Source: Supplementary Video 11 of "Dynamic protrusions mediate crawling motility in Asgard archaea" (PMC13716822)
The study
The authors set up oxygen-free live-cell microscopy of two cultivated Asgard archaea, Ca. Lokiarchaeum ossiferum and Ca. Margulisarchaeum peptidophilum, and examine their cell shape and behaviour on glass, including with inhibitors of eukaryotic actin.

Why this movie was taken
It is part of the basic description of the second species, M. peptidophilum strain HC1 (Hodarchaeales lineage), grown in co-culture with the archaeon Methanocalculus sp. MC2 (about 70:30). No inhibitor is mentioned for this movie. Cells that have attached to glass are filmed by upright phase contrast in sealed anoxic chambers; there is no fluorescent marker. The paper describes these cells as having a cell body with protrusions extending from it. It does not say which objects in the frames, if any, are MC2 or debris. Three panels show separate fields: two on the left (clock 00:00 to 09:58 min) and one on the right (00:00 to 24:55 min), so the clocks run at different rates. Recorded at 2 or 5 s per frame; the clocks suggest 2 s left, 5 s right. Scale bars 20 µm.

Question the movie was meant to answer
What, if anything, happens to the shape and position of attached M. peptidophilum cells over minutes?

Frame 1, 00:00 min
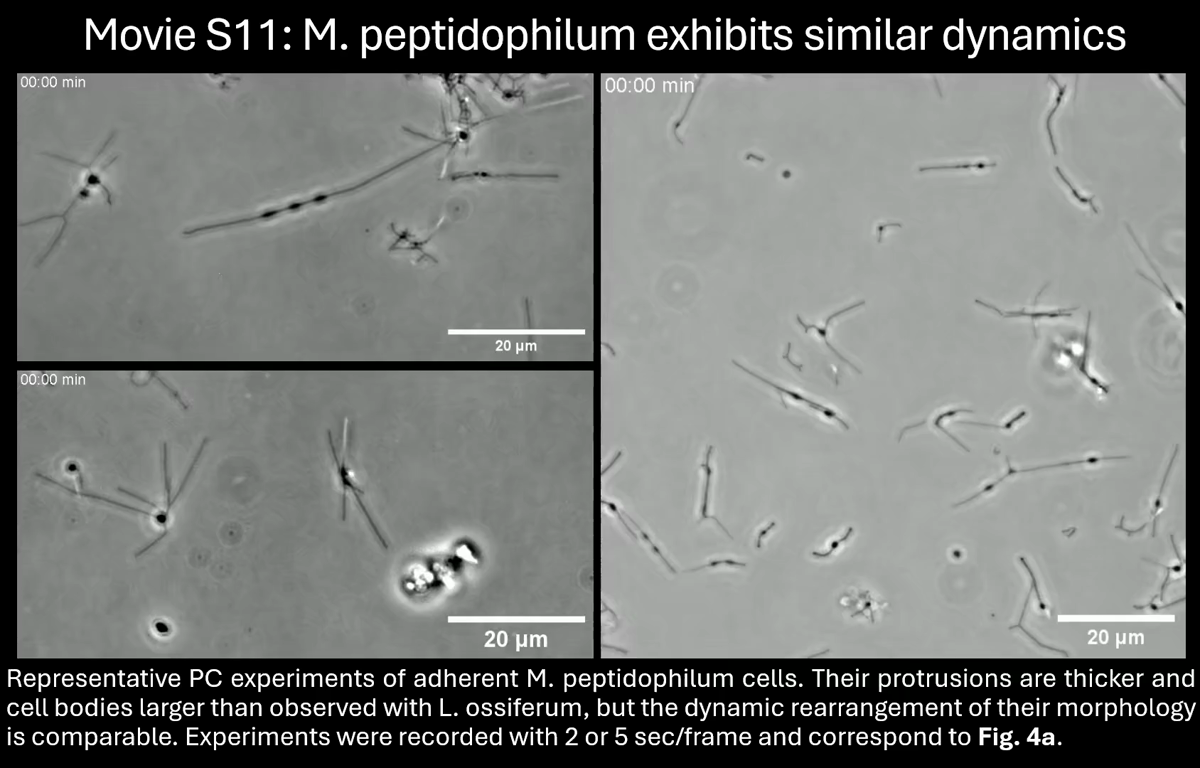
These Asgard archaea build a compact cell body and send long, thin protrusions from it, giving a small cell a large surface and wide reach. Phase contrast reports dry mass, so the bodies appear dense and the protrusions fainter. In the related *L. ossiferum*, cryo-tomography has shown actin-like filaments running through bodies and protrusions; Asgard genomes also encode actin regulators such as profilins. A similar scaffold probably supports these cells, but nothing here labels it. The species name suggests peptide fermentation, and the methanogen partner probably removes the resulting hydrogen or formate.

The attached cells start in varied shapes. In the lower left field, one body radiates about half a dozen nearly straight protrusions, many around 10 µm long, which suggests internal stiffness. Its neighbour has one bright protrusion, probably lifted out of focus off the glass. In the upper left field, several swellings share one thread roughly 40 µm long; these could be one cell with several bodies or cells linked in a chain. Many cells in the right field are simpler, with one or two bodies and few arms, some bent or forked. Small round objects cannot be assigned to either species.

The movie asks whether attached cells remodel these arms and shift their bodies over minutes, or hold a fixed architecture. One frame cannot tell.

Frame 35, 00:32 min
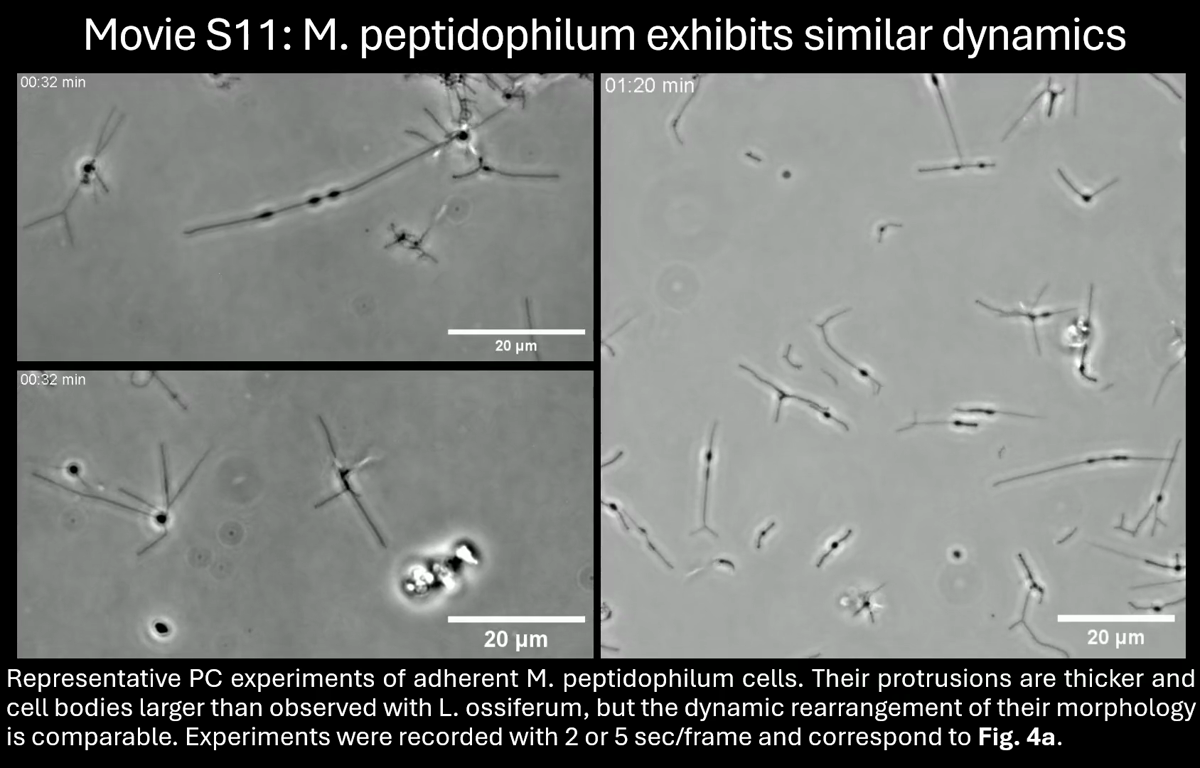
The attached cells actively redistribute their contents along their protrusions and remodel those arms within seconds to a minute. In the right field (80 s), one swelling travels along a forked thread, through the fork and on toward its neighbour, about 18 µm at roughly 0.2 µm/s. The fork stays put as it passes, so cell material moves relative to the protrusion; only later does the trailing side shorten and the thread straighten, while its leading tip advances. A three-armed cell likewise shifts its body about 10 µm down one arm and keeps a bent thread behind it.

In the upper left field (32 s), two swellings shift a few micrometres along the long thread while the third and the thread's end stay still. The lower left radiating cell barely changes, while its neighbour spreads its arms into a cross.

Different directions and still neighbours argue against fluid drift. Actin turnover coupled to adhesion or membrane tension could drive this, but the movie does not test it.

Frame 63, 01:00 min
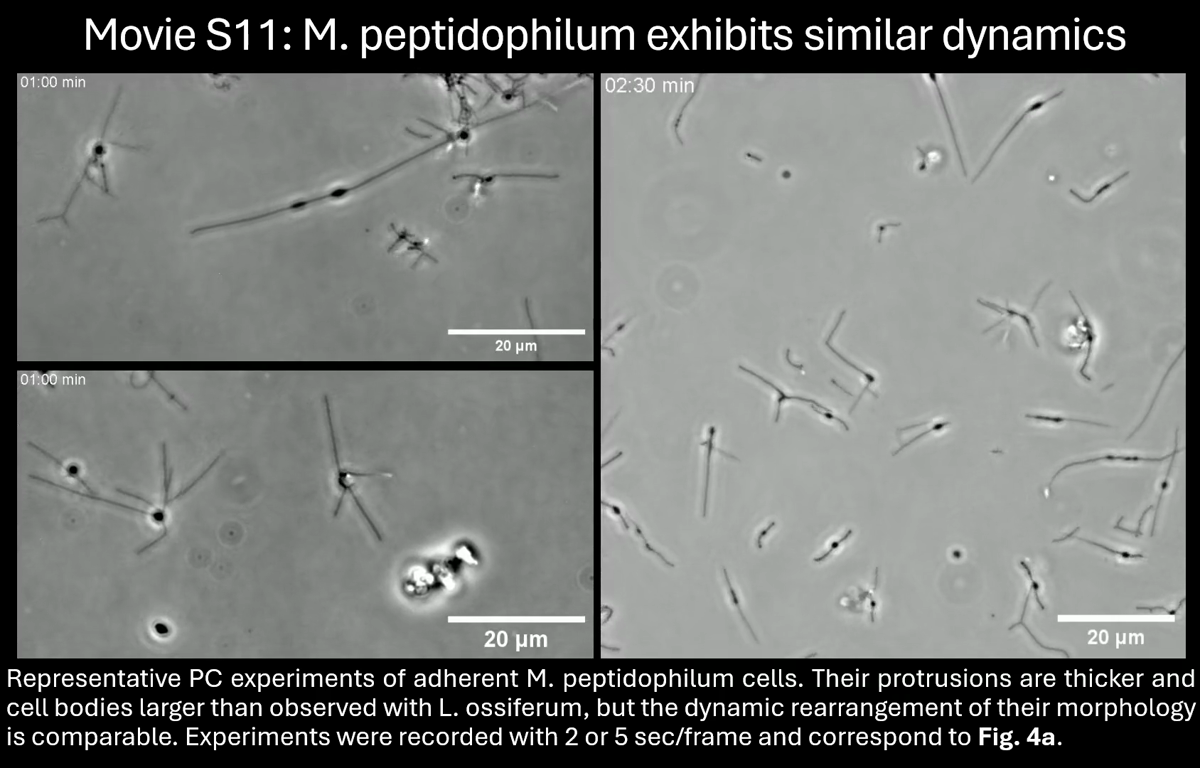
The swellings on the long thread (upper left field) now behave like mobile packets of contents inside a shared envelope. The rear of the neighbouring pair catches up with its almost stationary partner, and by about 00:50 they form one larger body that stays single. The third follows, covering about 5 µm in 28 s, while the thread's free tip moves only about 1 µm. This favours one cell with several bodies over a chain of separate cells, although phase contrast cannot exclude two tightly packed bodies.

In the right field (70 s), a straight cell about 13 µm long near the top buckles between 01:45 and 01:50 and has balled up and partly lifted by 02:05. That is probably too fast for filament disassembly alone, so lost adhesion with folding is likelier. A neighbour's arm had just grown across it, but contact need not be the trigger. Two cells lying side by side slide apart in opposite directions until their bodies are nearly 20 µm apart, further evidence against drift. A vertical cell loses its terminal fork as its body moves toward the other end, and a three-armed cell becomes a straight spindle. The lower left radiating cell largely keeps its arms. Local cytoskeletal turnover and selective release of adhesion could together produce such varied behaviour, but neither is visible here.

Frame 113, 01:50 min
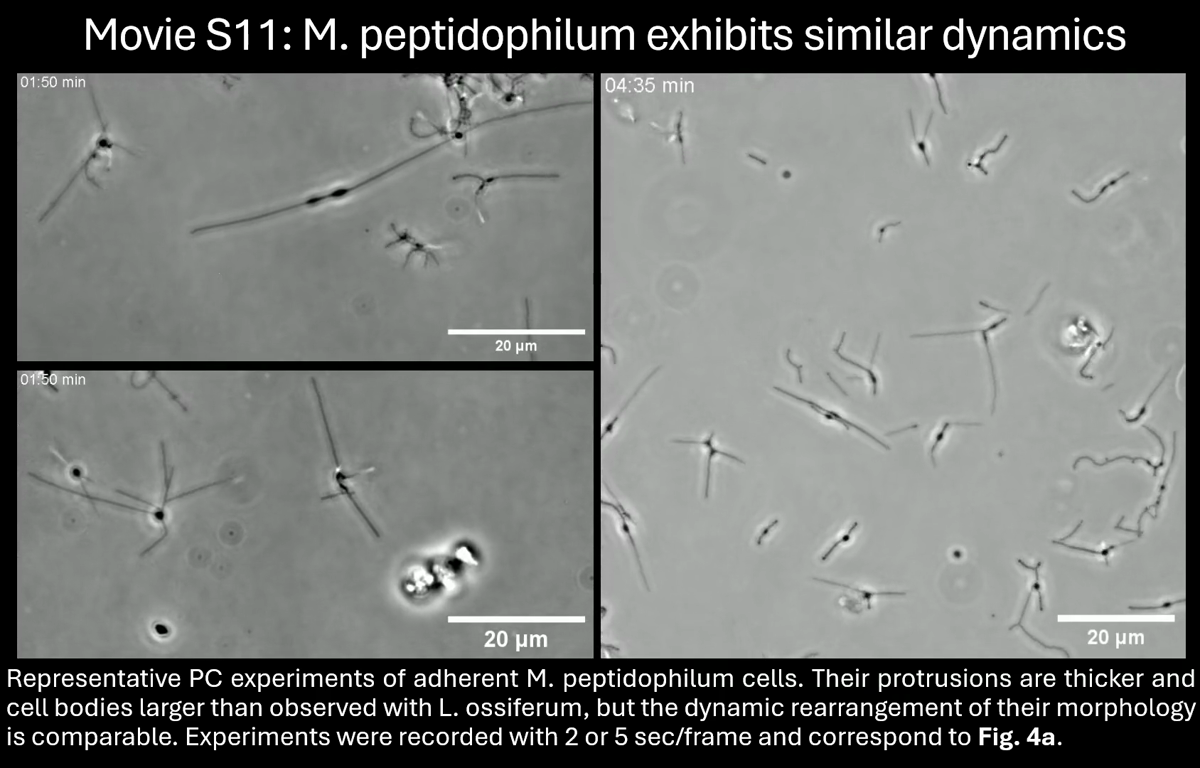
Individual cells now switch between branched and elongated layouts, so body plan looks like a temporary state rather than a fixed type. Over 125 s in the right field, the central branched cell loses its side arms and pulls into a straight spindle about 20 µm long. The many-armed cell does something different, shifting its body about 5 µm and ending with two long arms and a short one. A thin segment remains where one former arm lay, perhaps still glued to the glass, but phase contrast cannot tell whether it was severed or joined by an invisible tether. The vertical cell gains cross-arms as its long arm shortens.

In the upper left field (50 s), the trailing swelling closes on its partner from about 6 to 3.5 µm, mostly within 20 s, then stalls without merging, so mergers are not automatic. The lower left radiating cell stays put while one arm pivots. Local arm growth, retraction and adhesion probably compete for limited membrane and cytoplasm, though their motors remain untested here.

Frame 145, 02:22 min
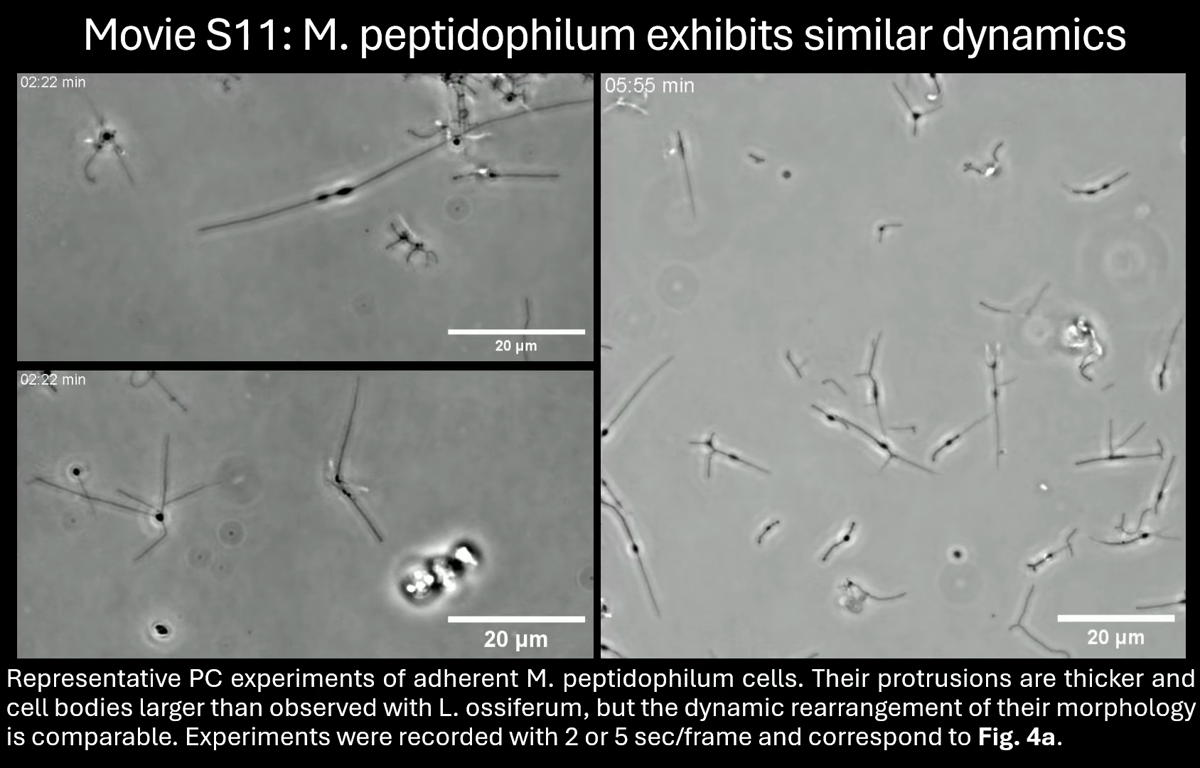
The cells now move contents forward as the arm itself grows, and one arm lets go of the glass within seconds. In the right field (80 s), the many-armed cell lengthens one arm by about 9 µm (roughly 0.1 µm/s), and from the start one of its swellings travels a similar distance inside that arm. A second swelling waits at the junction until about 05:15 and then follows, as the sideways arm shortens and lifts. Matching rates would fit tip growth and transport driven by one process, perhaps filament assembly, though two independent processes could also keep pace. The thin segments beside the old junction stay put, so a tether to this body looks less likely; they could be shed arms or separate small cells.

The central spindle resolves into two swellings 10–12 µm apart on a continuous thread, so contents can split as well as gather; this need not be division.

In the upper left field (32 s), one cell's roughly 14 µm arm peels off the glass within about 4 s and then waves above it, still joined to the body. Lost adhesion, rather than disassembly, therefore explains why the arm seems to vanish. The long thread's paired swellings keep their spacing. Below, the radiating cell's neighbour swings an arm around a stationary body, suggesting a stiff arm with a released tip.

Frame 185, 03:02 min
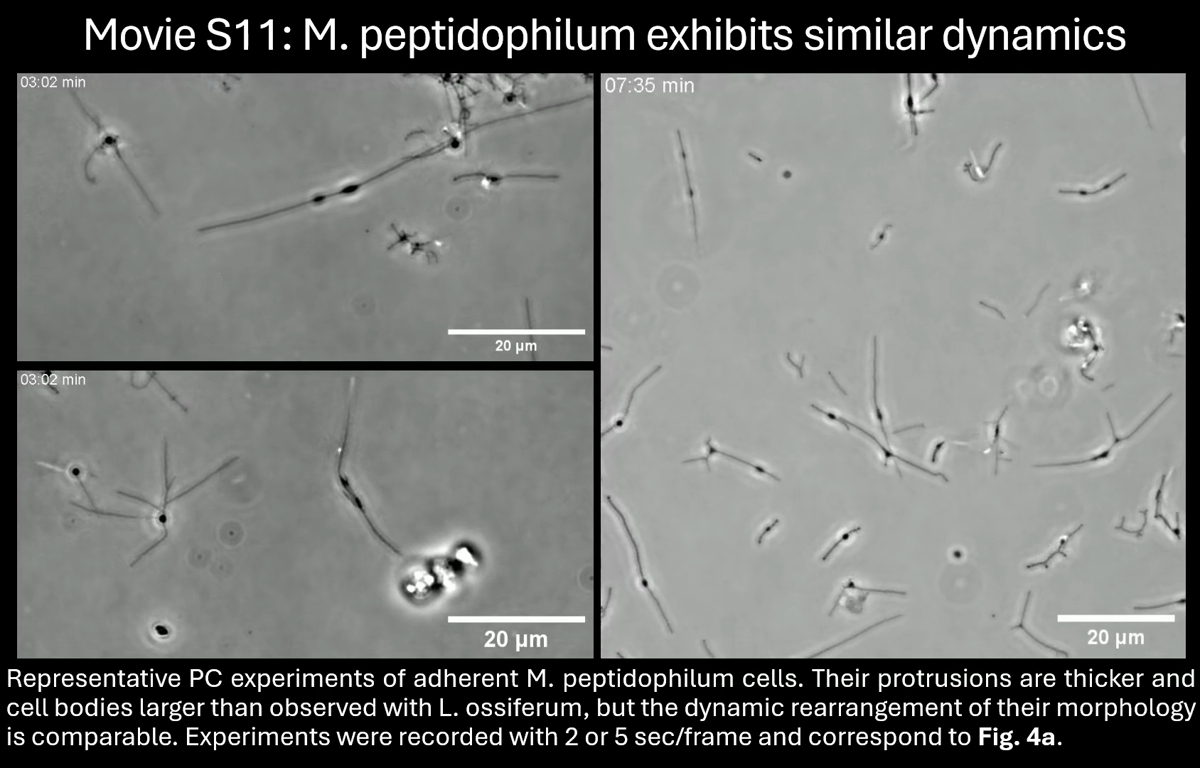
Attached cells keep trading compact, branched and elongated layouts, and their contents divide and shift as the arms are rebuilt. In the right field (100 s), the cell with upright side arms becomes a gently bent thread about 27 µm long. The many-armed cell, now a vertical rod, shortens from roughly 20 to 11 µm and regains cross-arms as its body moves about 7 µm further down. The smaller cell beside it only appears to shrink to a stub, because its arm lifts off the glass and swings instead of retracting. A straight cell near the top lengthens from about 14 to 22 µm as a second swelling forms. Neighbours changing oppositely suggests that each cell controls its own balance of growth, retraction and adhesion, perhaps through local actin turnover.

In the upper left field (40 s), the long thread's trailing swelling runs about 2.5 µm toward the free tip and then returns, so transport within one arm is reversible.

In the lower left field, the radiating cell's body stays anchored while one arm shortens and another pivots. Its neighbour moves contents into its lower arm as two swellings, and the arm's tip advances mainly near the end, so filling here runs ahead of extension. The upper arm thins, consistent with it supplying material, though its outer part has also lifted out of focus.

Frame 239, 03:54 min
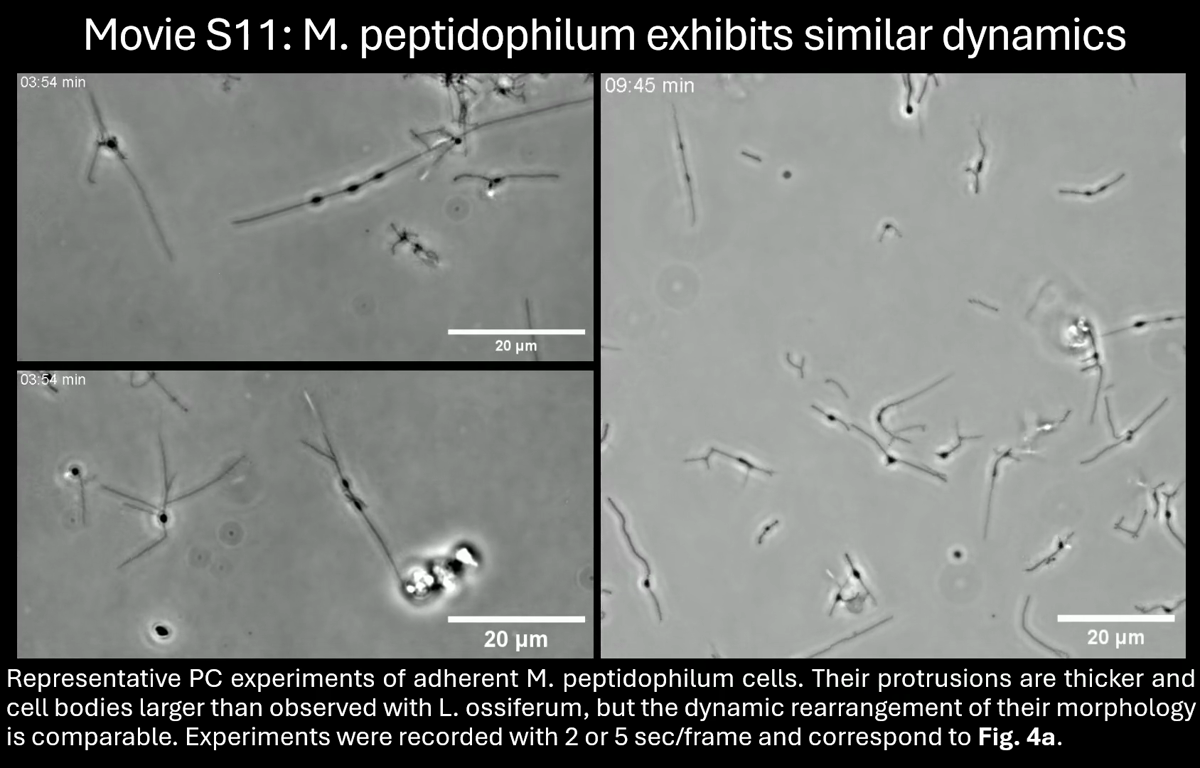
The cells now move arm tips while their bodies stay nearly still, so arm length can change without bulk transport of contents. In the upper left field (52 s), the long thread's free tip withdraws about 5 µm, roughly 0.1 µm/s, while its two swellings hold position and a third splits from the rear one and moves away from the tip. Nearby, another cell extends one arm by about 6 µm. In the right field (130 s), the vertical cell's lower arm grows about 8 µm in 90 s at a similar pace. Such steady rates would fit filament assembly and disassembly, though membrane flow could also contribute.

The gently bent thread behaves differently. Its leading swelling starts back toward the junction first, and only then does the emptied arm pull in, about 7 µm within 15 s. Clearing the contents may precede release of adhesion, letting stored tension retract the arm. The upright arm of the central cell shortens as a side branch takes over as its longest arm, so these cells can re-route growth. A blurred, branched object also comes into focus beside the vertical cell, possibly a cell settling from suspension.

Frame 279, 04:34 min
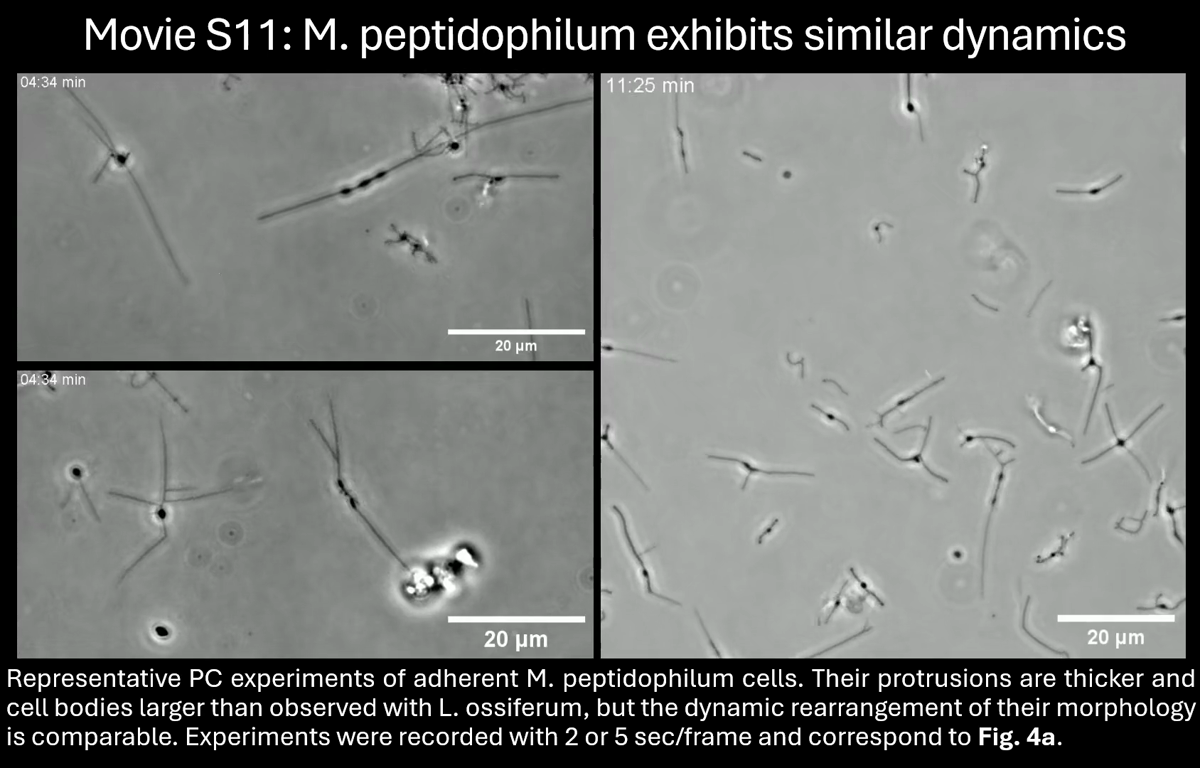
The cells can rearrange contents and arm length as separate steps. In the upper left field (40 s), the three swellings bunch together first, the one nearest the free tip moving about 3 µm within 15 s while the tip stalls. The tip then withdraws about 4 µm, and the cluster keeps its spacing. Internal transport or membrane tension could gather the swellings before tip adhesion yields. Nearby, a cell shifts its body about 3 µm as its long arm's tip advances about 4 µm.

In the right field (100 s), the vertical cell's lower arm grows a further 10 µm, again roughly 0.1 µm/s, fitting sustained assembly at the tip or membrane supply. Two bodies that shared a thread near the centre lose their visible link; the left one stays while the right one moves about 5 µm away. This could be division, separation of touching cells or thinning of a tether.

In the lower left field, the branched cell's formerly lifted arm comes into focus, opening a fork, so lifted arms can return toward the glass.

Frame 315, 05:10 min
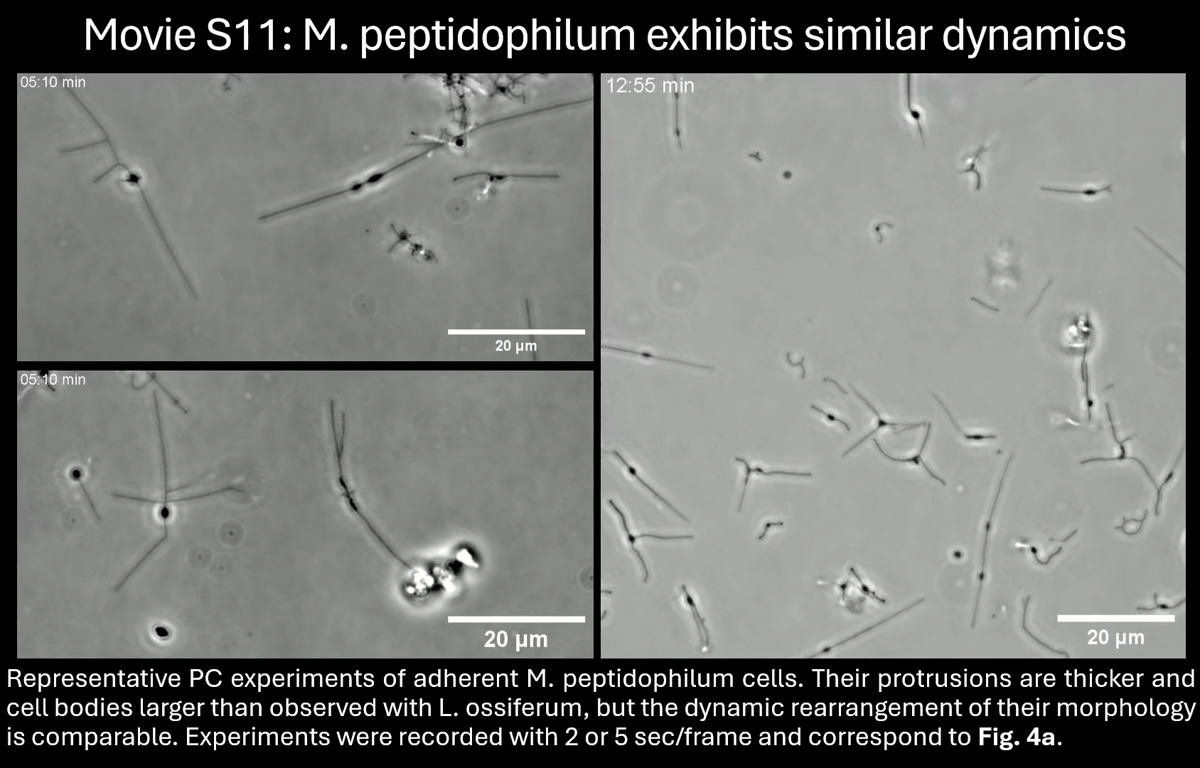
The vertical cell in the right field now fills the arm it built earlier. After that arm grew roughly 18 µm, its contents move in as two swellings that draw apart to about 9 µm. Over 90 s the leading one travels about 13 µm (roughly 0.14 µm/s), while the tip gains only about 5 µm and the rear cross-arms disappear. So this cell extends first and fills later. A cell near the left edge instead advances body and tip together by about 6–7 µm, as if growth in front matched withdrawal behind. The four-armed cell loses one arm.

In the upper left field (36 s), a body slides about 3.5 µm past its own short side arm, which stays put, probably because it adheres to the glass. The long thread's three swellings become two as its tip stalls, so packets can coalesce without immediate retraction.

Local filament turnover, membrane tension or transport along filaments could supply the force, but none is distinguished here.

